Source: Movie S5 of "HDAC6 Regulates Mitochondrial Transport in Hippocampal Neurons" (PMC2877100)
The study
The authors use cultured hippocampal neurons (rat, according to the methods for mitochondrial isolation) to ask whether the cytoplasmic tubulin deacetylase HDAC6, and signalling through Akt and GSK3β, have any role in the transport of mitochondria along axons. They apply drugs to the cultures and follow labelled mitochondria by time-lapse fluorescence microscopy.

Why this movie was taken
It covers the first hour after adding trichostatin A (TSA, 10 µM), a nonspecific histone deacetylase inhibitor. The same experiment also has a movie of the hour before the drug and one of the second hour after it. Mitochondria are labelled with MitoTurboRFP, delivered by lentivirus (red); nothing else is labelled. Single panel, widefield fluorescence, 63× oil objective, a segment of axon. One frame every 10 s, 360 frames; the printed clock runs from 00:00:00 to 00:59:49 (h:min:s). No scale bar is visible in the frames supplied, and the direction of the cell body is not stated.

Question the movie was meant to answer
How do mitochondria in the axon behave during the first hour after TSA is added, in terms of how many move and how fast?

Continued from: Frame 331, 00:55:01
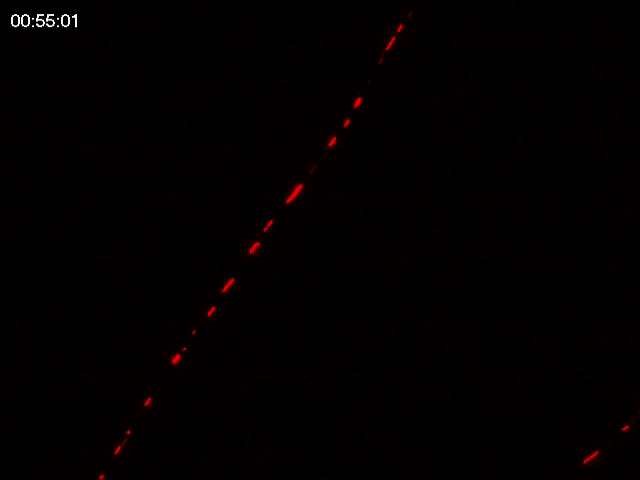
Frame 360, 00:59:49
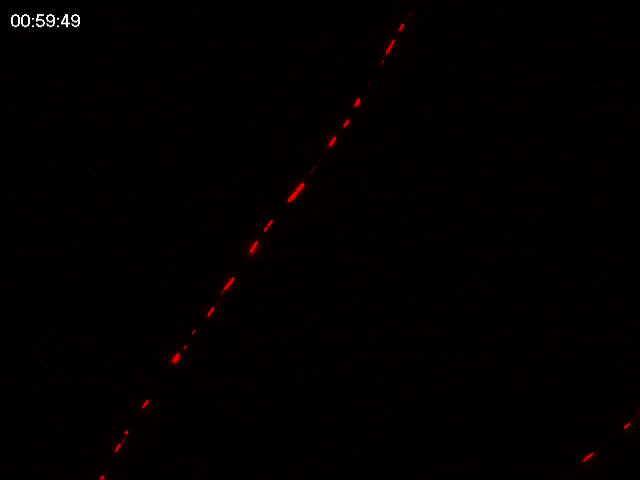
The small mitochondrion that entered near 53:20 completes its run along the main axon in the far-end entrant's direction, so motors are still carrying cargo at the end of the first hour. It lies before the longest mitochondrion at 55:49, is hidden against it and then halts just beyond until about 57:00, lengthens a small rod at 57:19, and appears near the opposite end at 59:01, reaching it by about 59:20. It can be seen in nearly every gap, and each parked outline recovers, favouring passage over fusion. The whole crossing took about six minutes, including two pauses of roughly a minute.

In the second neurite, an extra mitochondrion appears near the edge at 55:49. A small body lies beyond the long rod at 57:19, then is gone, leaving that rod shorter, near its width before the newcomer joined at 45:49. The newcomer has probably slid out again after overlapping the rod, although division is possible.

Most mitochondria remain parked and rod-like, so there is no sign of gross damage. Over this hour traffic stayed intermittent, without general mobilisation, although the two late runs cross the segment more promptly than the early movers. A modest or delayed TSA effect would need counts and speeds compared with the hours before and after.

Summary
The axon keeps mitochondria spaced along its length, most of them parked, while a minority move along microtubules. From other work, kinesin-1 and dynein drive opposite directions and anchors such as syntaphilin hold parked organelles; none is visualised here. About twenty MitoTurboRFP-labelled mitochondria lie in single file at 00:00, and their main landmarks are still recognisable at 59:49.

Five small mitochondria make long runs on the main axon. The first leaves mid-axon and exits at the far end (about 02:00–06:20), passing the far-end entrant on its way. The entrant crosses the other way between about 02:30 and 33:00, including a stall of some twelve minutes. A second runner travels from the opposite end to a rod near the far end (20:28–26:08), probably passing the entrant around 23:30–23:50, and stops there. Two more cross the whole segment in the entrant's direction (about 44:30–48:50 and 53:20–59:20). Otherwise organelles creep or shuffle; one creeper takes over twenty minutes to pass its neighbour. The second neurite carries about eight small movers away from the edge and about three edgeward. Rods mostly recover their outlines after a passage, favouring sliding past over lasting fusion. Identities through overlaps remain inferred.

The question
During the first hour after TSA, most axonal mitochondria stay parked. A few move in both directions, intermittently: a busy spell from 20:28 to 33:00, a main-axon lull until about 44:30, then two late runs. There is no general mobilisation.

The hour before the drug (Movie S4), in what looks like the same axon, shows one full crossing, one run over about two-thirds of the segment and one start near its end. Movers occupy a similar share of the gaps between parked rods on the main axon in both hours, so the number moving at any moment is not clearly higher. The later movers do cross faster: about 4 and 6 minutes for the whole segment, against about 16 minutes for the complete pre-drug crossing. The second hour (Movie S6) has more movers, two crossing in under 4 minutes. The second neurite differs: it is busier in this first TSA hour than before, then much quieter. The main axon therefore fits a modest, gradual rise in transport after TSA, mainly in speed at first, but these are a few movers in one axon without a vehicle control. Absolute speeds need a scale bar, and HDAC6 cannot be singled out.

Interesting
1. Movers often linger beside parked mitochondria (entrant stalled about 08:18–20:28; last runner paused 53:30–54:20 and 56:00–57:00). Parked organelles may mark crowded, anchored or high-calcium sites. The pauses are fairly certain, but the preference is not. Test: compare pause positions with randomised ones, imaging calcium and syntaphilin.

2. Two mitochondria beyond the mid-axon rod, separate at 38:31, shared an outline by 41:39 and then shifted along the axon as one rod to 59:49. This fits fusion or firm attachment better than a chance overlap, but overlap is not excluded; confidence in fusion is low to moderate. Test: photoactivate matrix GFP in one partner and watch whether it spreads.

3. The second neurite's long rod repeatedly jumps by about a quarter of its length and recoils within ten to twenty seconds (51:40, 52:20, 55:01), while its neighbour stays still. It may be pulled against an elastic anchor. The jumps are clear, the mechanism is a guess. Test: faster imaging with labelled syntaphilin, and see whether kinesin or dynein inhibition abolishes them.

